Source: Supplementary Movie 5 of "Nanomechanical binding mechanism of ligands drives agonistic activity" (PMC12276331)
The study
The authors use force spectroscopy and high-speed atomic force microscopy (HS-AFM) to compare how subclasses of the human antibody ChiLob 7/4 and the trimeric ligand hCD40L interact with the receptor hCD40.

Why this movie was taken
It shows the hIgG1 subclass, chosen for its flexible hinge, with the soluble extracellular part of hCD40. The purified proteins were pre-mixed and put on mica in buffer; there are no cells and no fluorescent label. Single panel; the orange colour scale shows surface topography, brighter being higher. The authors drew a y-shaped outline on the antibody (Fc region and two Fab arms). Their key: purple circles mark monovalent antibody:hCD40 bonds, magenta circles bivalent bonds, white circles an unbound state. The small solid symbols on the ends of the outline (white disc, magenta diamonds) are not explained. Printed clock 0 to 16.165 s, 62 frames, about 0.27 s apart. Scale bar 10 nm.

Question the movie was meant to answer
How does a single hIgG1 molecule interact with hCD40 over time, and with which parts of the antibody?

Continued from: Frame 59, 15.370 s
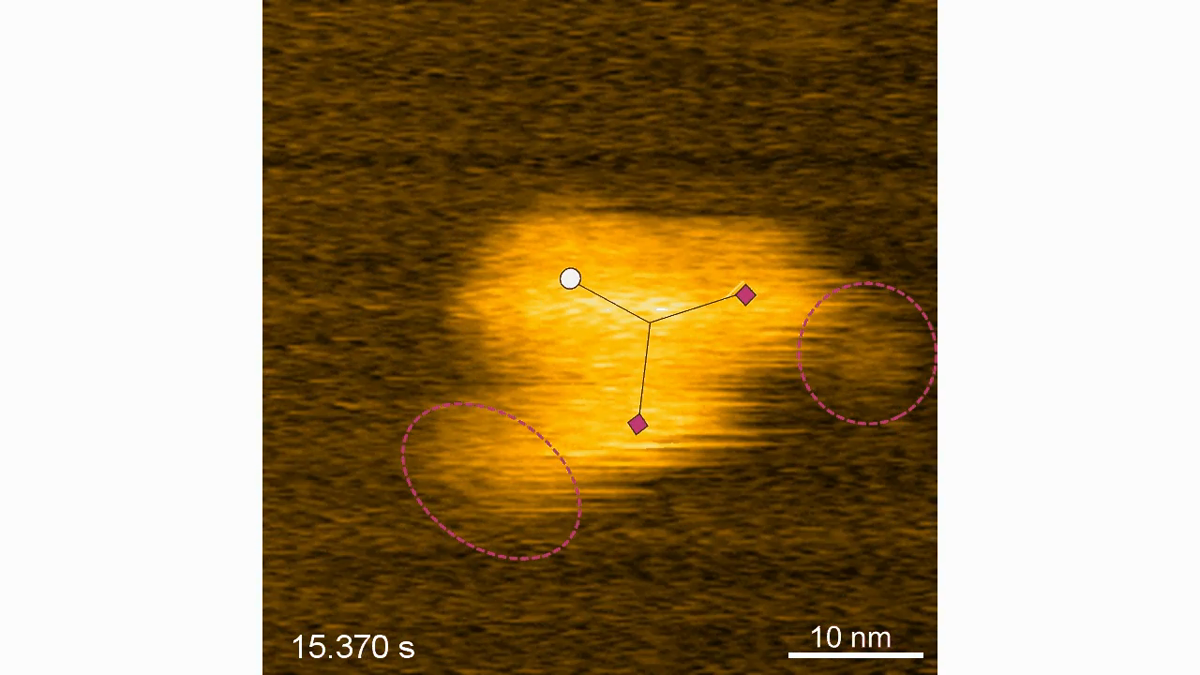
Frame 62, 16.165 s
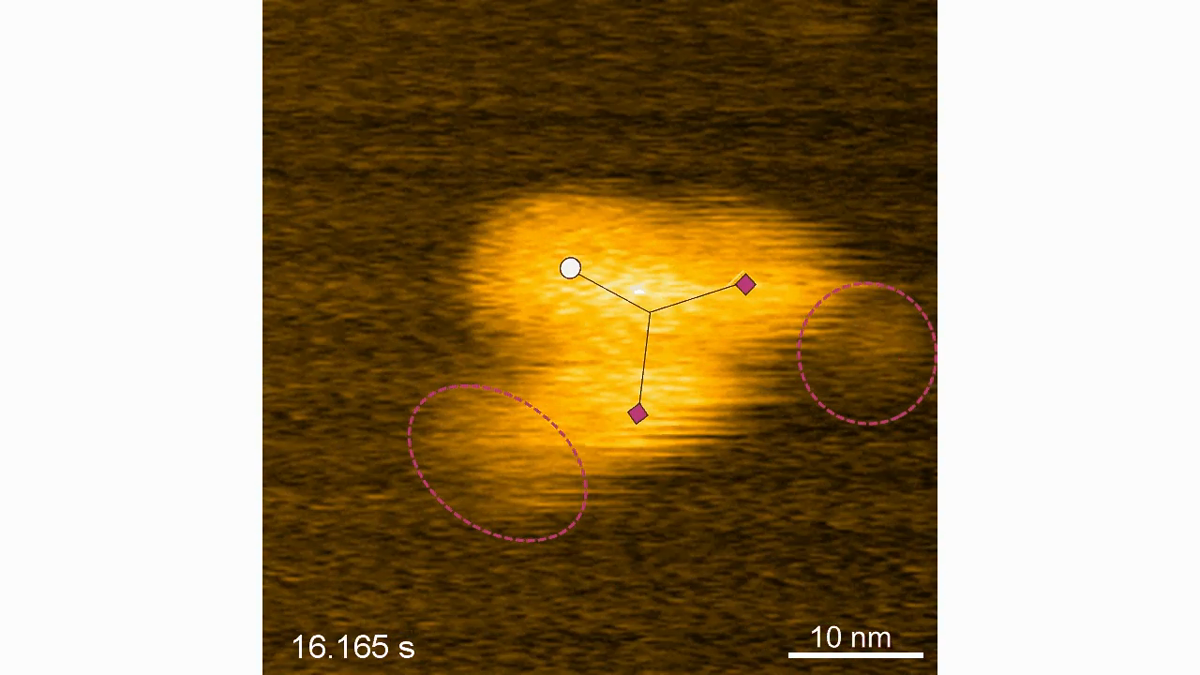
Both Fabs probably still hold hCD40 as the movie ends, and the complex is steady. The taller, smoother Fc end seen since 15.105 s persists, as do the lower lobe merged with its Fab and the fainter patch beside the other. Both patches stay within a few tenths of a nanometre of their places relative to the antibody. The lower arm's brief 7–8° swing in the outline at 15.635 s is not clearly matched by the antibody's shape, so it is not good evidence of hinge motion.

Over 16 s the authors mark no monovalent or unbound state. Against a faint spot fixed on the mica, the complex has hardly travelled: its large jumps were sample movement. The movie fits a single IgG1 engaging hCD40 through its Fabs, with no receptor seen at the presumed Fc. Adsorption to mica could prolong this apparent bivalency by confining all partners, and the second bond remains inferred.

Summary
Each Fab of the flexible IgG1 can bind hCD40, and the hinge would let the arms adjust separately. In cells, such receptor cross-linking supports signalling; here there are only purified proteins on mica. Both Fabs probably held hCD40 for the whole 16 s; each hCD40 patch may be one receptor or a small assembly.

The complex was far quieter than its jumps suggest. At 0.795, 7.420, 8.215, 9.275 and 10.865 s antibody and hCD40 moved about 4–5 nm together, but a faint spot on the open mica moved with them. Over the movie the complex kept its distance from that spot to about 0.5–0.7 nm, so these jumps are sample movement, not sliding. Relative to the antibody, the lower hCD40 lobe stayed within about 0.2 nm and the other patch within about 0.4 nm (standard deviations). The swings and turns of the authors' circles and outline are mostly not matched by the molecules. Real changes were in height: the lower lobe dipped briefly, most clearly at 13.515–13.780 and 14.575–14.840 s, and recovered each time, and at 15.105 s the Fc end became taller and broader.

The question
The movie answers the question partly. It supports one hIgG1 engaging hCD40 through both Fab arms, with no receptor seen at the presumed Fc. The authors mark bivalent bonds throughout and no monovalent or unbound state, so the movie gives neither a release rate nor a rebinding rate. Their other hIgG1 recording (Movie 6) does mark one arm unbound in a single scan, at 7.250 s, and bivalent again in the next. The lower bond is better supported, because its lobe stays merged with the Fab throughout. The other patch is fainter, usually joined to its Fab by a saddle nearly as high as itself, but tip broadening could create that bridge. Constant spacing does not prove a bond either, since the unattached mica spot kept its distance almost as well. Hinge flexing is not demonstrated. Lobe identities rest partly on the outline, and mica may prolong apparent bivalency.

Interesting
1. On the open mica, one faint spot stayed for 16 s, while another was lost by about 2.6 s. Both hCD40 patches beside the antibody stayed. Attachment to Fab would explain their retention, but so would adsorption. Confidence is low with two spots of unknown identity. Epitope-mutant hCD40, or counting residence times of hCD40 near and far from antibodies, would test it.

2. The Fc end reaches about 2.5 nm farther out from 15.105 s and its edge becomes smooth. Fc may have settled on the mica. The background grain fell in the same scan, so a tip or tracking change is at least as likely. Repeating this while logging tip force and amplitude would separate the two.

3. The outline widens the Fab–Fab angle from about 95° to 113° at 13.780 s and lengthens one arm at 11.130 s, yet the topography shows neither. At this resolution an outline should not be read as hinge motion. Blind tracking of many molecules, including stiff-hinged hIgG2, with a sharper tip would show whether IgG1 arms really open while bound.

